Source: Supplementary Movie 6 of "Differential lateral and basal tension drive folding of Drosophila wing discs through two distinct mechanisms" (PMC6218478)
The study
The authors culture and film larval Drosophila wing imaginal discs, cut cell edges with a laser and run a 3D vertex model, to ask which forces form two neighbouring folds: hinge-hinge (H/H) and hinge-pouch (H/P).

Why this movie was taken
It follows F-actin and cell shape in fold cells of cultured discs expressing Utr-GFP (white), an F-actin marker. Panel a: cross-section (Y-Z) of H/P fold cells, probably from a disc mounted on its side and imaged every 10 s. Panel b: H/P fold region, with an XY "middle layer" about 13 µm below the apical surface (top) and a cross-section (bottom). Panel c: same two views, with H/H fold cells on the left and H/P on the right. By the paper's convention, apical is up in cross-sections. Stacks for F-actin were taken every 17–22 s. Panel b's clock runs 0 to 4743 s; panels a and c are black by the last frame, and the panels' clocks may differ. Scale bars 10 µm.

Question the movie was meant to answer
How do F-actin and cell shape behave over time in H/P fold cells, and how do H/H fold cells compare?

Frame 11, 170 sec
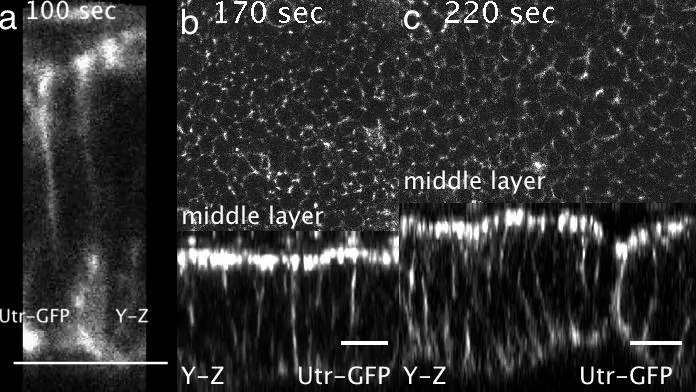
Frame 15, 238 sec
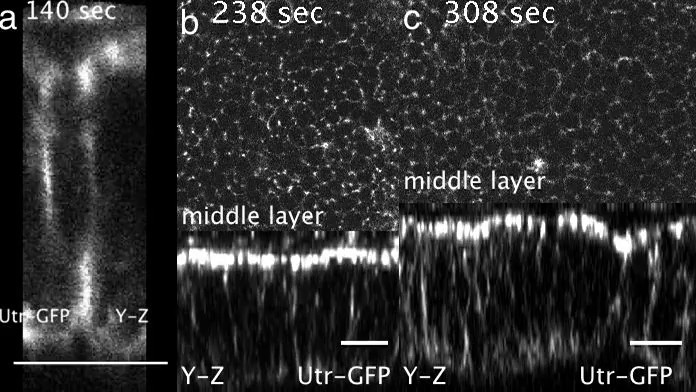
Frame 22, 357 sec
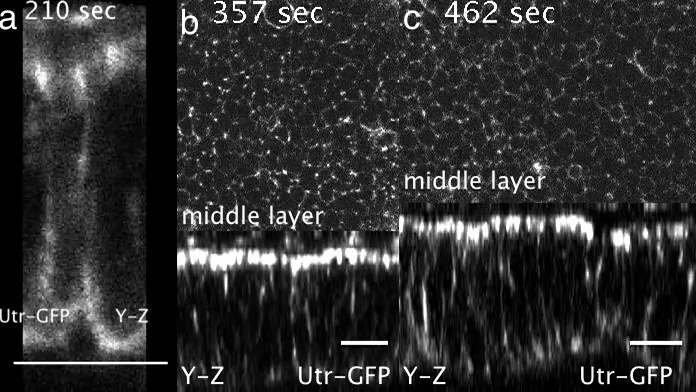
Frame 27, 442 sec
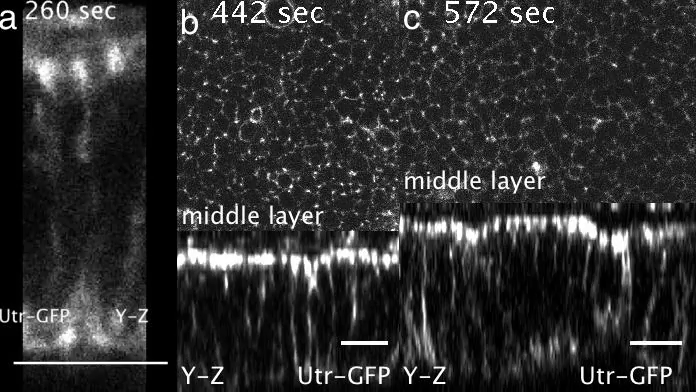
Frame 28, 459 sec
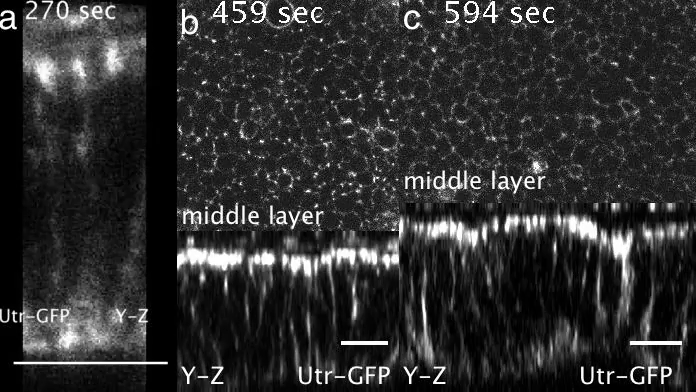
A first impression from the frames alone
A lateral F-actin pulse draws apex and base together, notching the basal surface, and then relaxes. The frames show F-actin condensing along the basal third of one edge while the basal cortex under it rises by about 2.5 µm and the apex sinks. The edge loses about a fifth of its length by 170 s and recovers most of it by 270 s, after the bundle disperses. Whole-sheet drift cannot move the two ends toward each other. Inference: an individual lateral pulse can pull on the base as well as the apex, so lateral and basal mechanics may be coupled in H/P cells. Basal indentation near the strand that then recovers elastically is not mentioned in the background. It is one site in one thin section, so a section tilt remains possible.

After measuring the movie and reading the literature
Lateral actin pulse and a brief basal dent
At one cell edge in a fly wing-disc fold, a burst of actin along the side coincided with a one-fifth loss of height, and a dent about 2 µm deep showed in the actin outline of the bottom surface and was gone about 100 seconds after its deepest point; whether the burst caused the dent is not shown.

What is missing comes first. No file here has a membrane or matrix marker, a cut made during a notch, or matrix digestion, so cause and elastic recoil are untested.

What is seen is one event. At one of three edges in panel a, length falls from 19.8 to 15.8 µm by 160 s and is 18.4 µm at 270 s. The ends approach each other: the apical spot sinks 1.8 µm and the base rises 2.6 µm. Against its flanks the base forms a notch 2.2 µm deep that is gone by 260 s. Basal-third actin rises fourfold and peaks 20 s before the deepest notch. Motion is smooth and no spot swaps.

The same panel limits the claim. Of two edges with strong bundles, only one notched; the base at the other rose about 0.7 µm. The right edge, with flat actin, also shortened 7%, so a slow tissue trend contributes; corrected for it, the apex keeps about 43% of its sinking rather than two thirds. The notch outlasts the basal bundle's peak by about 80 s.

Most of this is published. The sequence is Fig. 6c; Fig. 6e plots its height loss and recovery; Fig. 6f gives the coupling in 12 sections. The notch is visible in Fig. 6c, but I found no text or plot naming it. The discussion says the basal surface resists deformation, meaning net folding.

Is the base pulled? In Movie 9, one actin-rich strand is cut. The base beneath it, steady beforehand, falls 0.4 µm in about 10 s against nearly still flanks. Wound effects are possible, about 80% of the arch remains, and arch depth beforehand does not follow strand intensity (r = -0.13, n = 12). Movie 7 gives a weak lift of about 0.3 µm, just above its null; Movie 8 gives none. Panel c's correlation falls below its null when blur is controlled. No other movie shows a clear notch that forms and relaxes.

The main rival is loss of label: cortical signal falls from about 140 to 53, and the wedge is as dim as cytoplasm and outside alike.

The nearest known result is the source paper itself. Beyond it, a basal indentation with cell shortening is reported at the wing margin, and two-ended pulling in dying leg cells. What is left as new is a separate reading of the base at one edge and one cut. My verdict: a real event, mostly already reported as height pulsing; a modest new case of a known kind, not yet a property of H/P cells.

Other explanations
1. Cortical F-actin clears under the strand, or a local bleb forms, and the membrane stays flat. For: cortical signal falls 140 to 53 and wedge brightness does not separate cytoplasm from outside. Against: a continuous bright arch rises and returns. Not excluded. About 0.2.
2. Section tilt, or a neighbour with a recessed base entering the plane. For: one section; only one edge notches. Against: three apical spots and the strand keep their place with smooth motion. About 0.1.
3. Basal actomyosin constriction folds the base, independently of the lateral pulse. For: the paper shows basal area pulses (Supplementary Fig. 7h-p). Against: basal cortical actin falls here. About 0.1.
4. Drift, bleaching, splice or display scaling as the whole cause: rejected by opposite end motions and smooth frame differences. A slow tissue-wide height loss does contribute, as the right edge shows.
For Movie 9 alone: wound damage, or the retracting stump pushing the base, could give the 0.4 µm fall.

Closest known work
Nearest: PMC6218478 (the source, opened). Same sequence, pulse, height loss and recovery; Fig. 6c even shows the bump. Left as new: a separate measurement of the base (2.6 µm up, about 85% back) at one edge, and the fall of the base after one cut.
- PMC11961693 (passages opened): wing-margin cells shorten with basolateral F-actin and a local basal indentation when integrin adhesion is lowered. Same pairing; differs in being a fold toward the base at another site, with no reversible pulse in the passages read.
- PMC6658619 (passages opened): apico-basal myosin cables in dying leg cells; cuts show force on the apex and a basally anchored nucleus. Same two-ended pulling; the base there is a resisting anchor.
- PMC6609679 (passages opened): apico-basal myosin structures transiently pull the apex; no basal notch in the passages read.

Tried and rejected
- Drift and bleaching as the whole cause: rejected; a slow tissue trend is real, however (right edge -7%).
- Second bundle-bearing edge (left): no clear notch, about 0.7 µm only. Counts against a general rule.
- Wedge brightness as a test of outside against cytoplasm: inconclusive.
- Movie 9 arch depth against strand intensity before the cut: no relation, r = -0.13, n = 12.
- Movie 8 base dents: no correlation; detector not validated.
- Panel c: correlation falls from 0.31 to 0.10, below its null, when the actin window is kept away from the base.
- Movie 9 outline with a peak-dependent threshold was noisy; two fixed thresholds agreed.
- Movie 9 uncut control: its basal outline could not be traced reliably (text, tilted edge); the intensity centroid moved less than 0.2 px. This is a weak control.
- My earlier statement that the apex keeps two thirds of its displacement is narrowed, because the right apex also sinks slowly.

